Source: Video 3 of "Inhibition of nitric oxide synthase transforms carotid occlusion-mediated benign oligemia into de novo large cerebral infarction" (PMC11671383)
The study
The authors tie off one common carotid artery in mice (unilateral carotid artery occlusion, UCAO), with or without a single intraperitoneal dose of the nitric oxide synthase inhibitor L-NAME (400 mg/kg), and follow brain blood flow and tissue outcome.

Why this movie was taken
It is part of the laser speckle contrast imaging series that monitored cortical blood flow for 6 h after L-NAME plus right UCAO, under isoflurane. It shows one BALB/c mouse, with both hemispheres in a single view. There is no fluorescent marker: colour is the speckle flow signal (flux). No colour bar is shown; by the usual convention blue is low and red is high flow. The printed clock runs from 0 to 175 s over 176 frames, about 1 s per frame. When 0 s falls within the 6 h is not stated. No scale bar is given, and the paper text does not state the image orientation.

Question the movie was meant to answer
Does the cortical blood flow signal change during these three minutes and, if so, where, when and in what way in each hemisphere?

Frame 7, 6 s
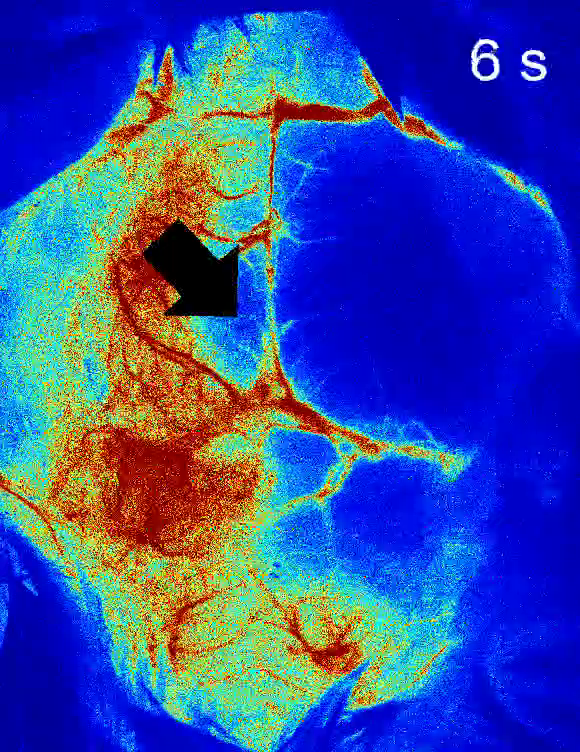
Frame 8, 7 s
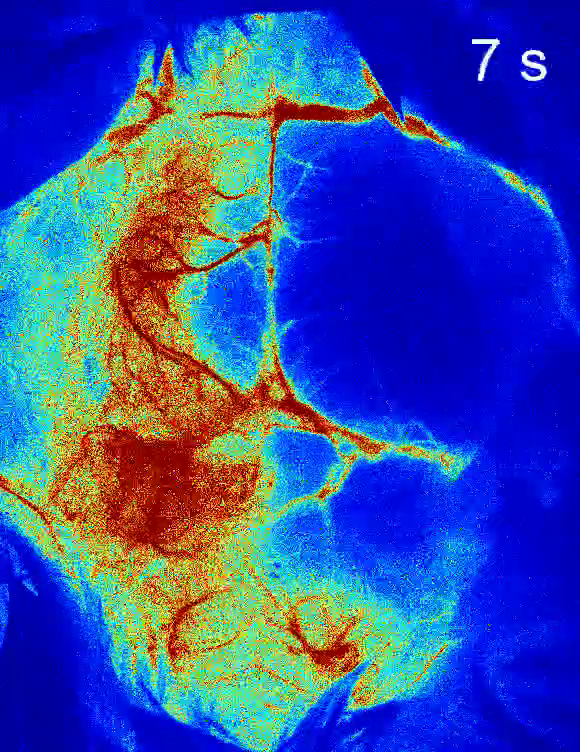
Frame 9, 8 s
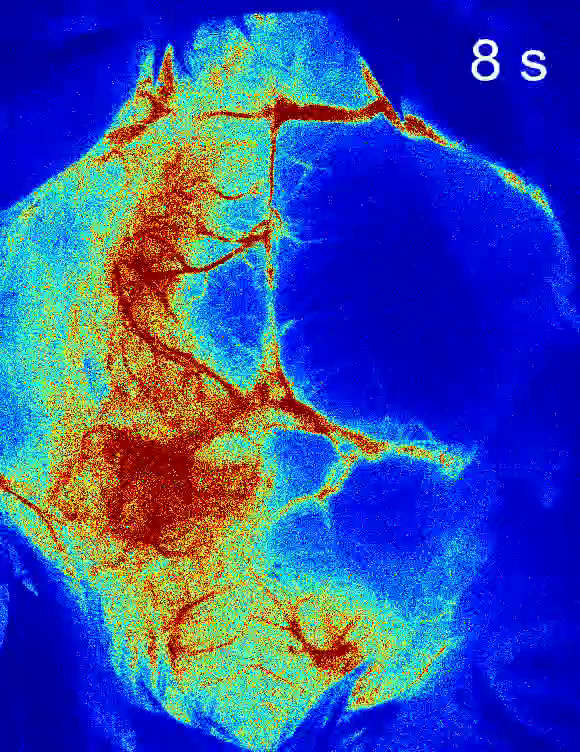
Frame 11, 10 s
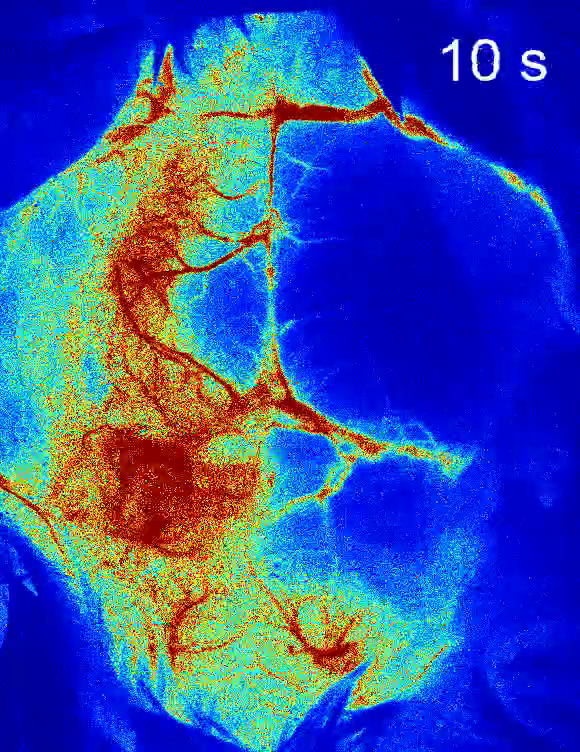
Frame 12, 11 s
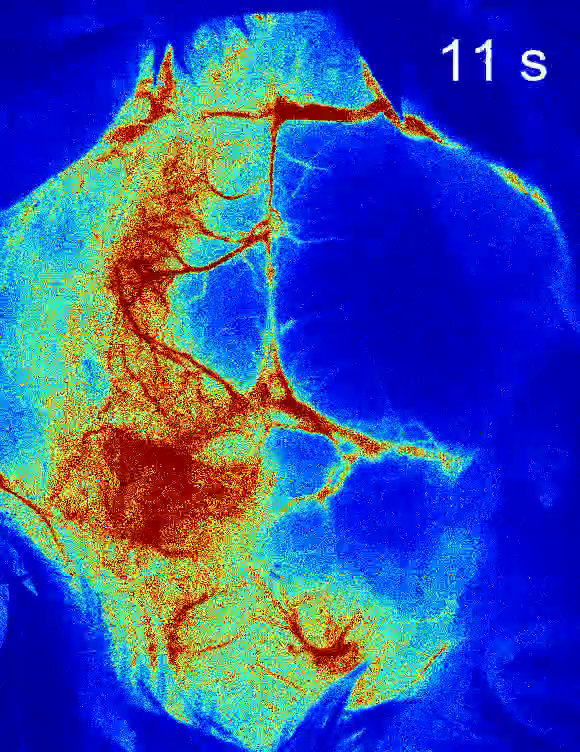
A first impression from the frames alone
Reversible spreading flow loss in the hemisphere opposite the near-flowless one, starting at the edge of an existing low-flow patch. Seen: flow falls at the lateral margin of the midline patch by 5-7 s. The edge moves laterally and forward in order, medial flow is nearly lost by about 34 s, and it largely returns by 140-175 s. No rise in tissue flow precedes the loss. Established: spreading depolarization can cause constriction, and this is enhanced when nitric oxide is low. Inference: NOS inhibition may turn a marginal patch in the cortex with the open carotid into a wave trigger, so the hemisphere assumed to be healthy is also at risk. The authors already label the event 'Transient SI', so the event itself is known. The side and the trigger site are the parts to follow up.

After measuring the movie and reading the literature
Blood-flow wave also strikes the open-artery hemisphere
In one mouse, about four hours after one neck artery was tied under a nitric oxide blocker, a wave of lost blood flow crept outward from near the midline across the brain half whose artery was still open and mostly reversed within about two minutes, an event the authors themselves report.

Two limits come first. The movie carries no electrical, vessel-diameter or pressure record, so cause and mechanism are untested. And the claimed start at the edge of the low-flow patch is not settled: the authors' arrow covers most of that edge at the onset.

What is seen is a travelling, reversible loss of flow in the hemisphere with the open carotid, one event in one mouse. The lateral neighbour fails later in 144 of 169 tile pairs, with 15 ties. The front moves at 3.8 px/s laterally, perhaps 5.5-6.5 mm/min if the paper's ROI size is a fair ruler, near the range of spreading depolarization. Failure time does not depend on starting flow. Flow does not rise first, as expected in mice.

The patch is older than the wave: its outline before and after matches with Dice 0.98. Whether the wave starts at its edge is another matter. In the five row bands free of the arrow, tissue outside the edge fails before the interior in three, ties in one and is later in one. Over 143 arrow-free tiles, failure time fits distance from a point near the midline, within the patch outline (rho 0.965), better than distance from the patch (0.802). An origin within the patch near the midline, or in cortex hidden in the midline cleft, is as compatible as the edge.

Recovery has its own order: posterior at about 75 s, then mid-medial, lateral and anterior cortex at 118-126 s. A far-lateral strip and the cerebellum drift down and do not return, so a slow systemic decline may be superimposed.

Neither of the two other speckle movies shows a contralateral wave. Video 1 has a similar front starting in low-flow tissue, on the occluded side. Video 2 is near-synchronous on both sides.

The source paper reports this event. Fig. 2C names it 'Transient SI in the contralateral hemisphere' and marks patch, loss and recovery. The supplement says SI could initiate in the contralateral hemisphere, in this mouse after persistent SI on the other side. Fig. S5 plots contralateral dips with the last SI in five mice. The authors already link SI to depolarization and NO-deficient oligemic tissue.

The reader's causal idea is partly supported: it agrees with the authors' reading, but one of ten mice with occlusion alone also had an SI, and this hemisphere was not simply healthy. What remains is front timing and an unresolved start site in one animal.

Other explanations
1. The wave arose in hidden medial-wall cortex or came across the midline. For: best-fit origin lies near the midline (x 260, y 280) and an anterior midline strip fails early. Against: patch interior fails after its outer edge in 3 of 5 clear row bands, but a tie and a reversal occur. ~30%.

2. Pressure or respiratory dip. For: cerebellum and far-lateral cortex drift down from the start, a 2-4 s flicker is present; Video 2 is near-synchronous on both sides. In Fig. S5, mean flow in all three contralateral ROIs dips together with the last SI, n = 5 mice, so contralateral dips may not always be waves. Against: ordered front, medial recovery while cerebellum keeps falling; no SI-related pressure change in the paper's 5 pressure-monitored SI mice, not this mouse. ~7% as main cause; a superimposed slow drift is possible.

3. Transient embolus or arterial narrowing. For: microthrombi and transient arteriolar constriction are reported in this model; recovery starts posteriorly. Against: smooth outward expansion. ~7%.

4. Display or editing artefact. Against: no repeated frames, static regions flat, patch outline restored. ~1%.

5. L-NAME not needed. 1 of 10 UCAO-only mice had an SI, without infarct; L-NAME alone 0 of 10. Both concern the 90 min series and ROI-1. The movie cannot decide.

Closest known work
PMC11671383 (source, opened in part): same event, same side, same proposed mechanism. Left as new: only measurements (front speed, order, no pre-rise, recovery order) and an unresolved start site.

PMC3610342 (review, opened passages): NOS inhibition deepens the initial hypoperfusion of spreading depolarization; in mice the early constriction is pronounced and hyperemia absent, so no pre-rise is expected. It cites Dreier 1998 (NOS inhibition plus raised K+ gives spreading ischemia). No carotid occlusion or contralateral start.

PMC9259535 (opened passages): bilateral carotid occlusion in rats; ischemic depolarization with a transient flow drop, described as spreading ischemia aggravated by low NO. Has electrical recording; global, not contralateral.

PMC9012276 (opened passages): peri-infarct depolarizations in mouse focal ischemia; no contralateral start in the passages read.

PMC8504421, PMC11816831 (abstracts only): depolarizations starting at obstructed flow, other models.

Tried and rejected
- Uniform dimming crossing a colour threshold: r = -0.06 with baseline.
- Patch is the front caught early: outline restored, Dice 0.98.
- Spliced or repeated frames: none; frame noise rises at frame 67 without a regional step.
- My earlier reading that the margin fails at 7-9 s and the interior at 12-14 s throughout: withdrawn, most of those rows lie under the arrow; the arrow-free test gives 3 of 5 bands, 1 tie, 1 reversal.
- Steps at frames 83-88 (red arrow) and 53-70 (text label) in the traces ignored.
- Vessel diameter not measured; pixels too coarse.
- Video 2 plane fit (R2 0.12) not usable as a wave; 2 s 'arrivals' in Videos 1 and 2 are arrow artefacts.

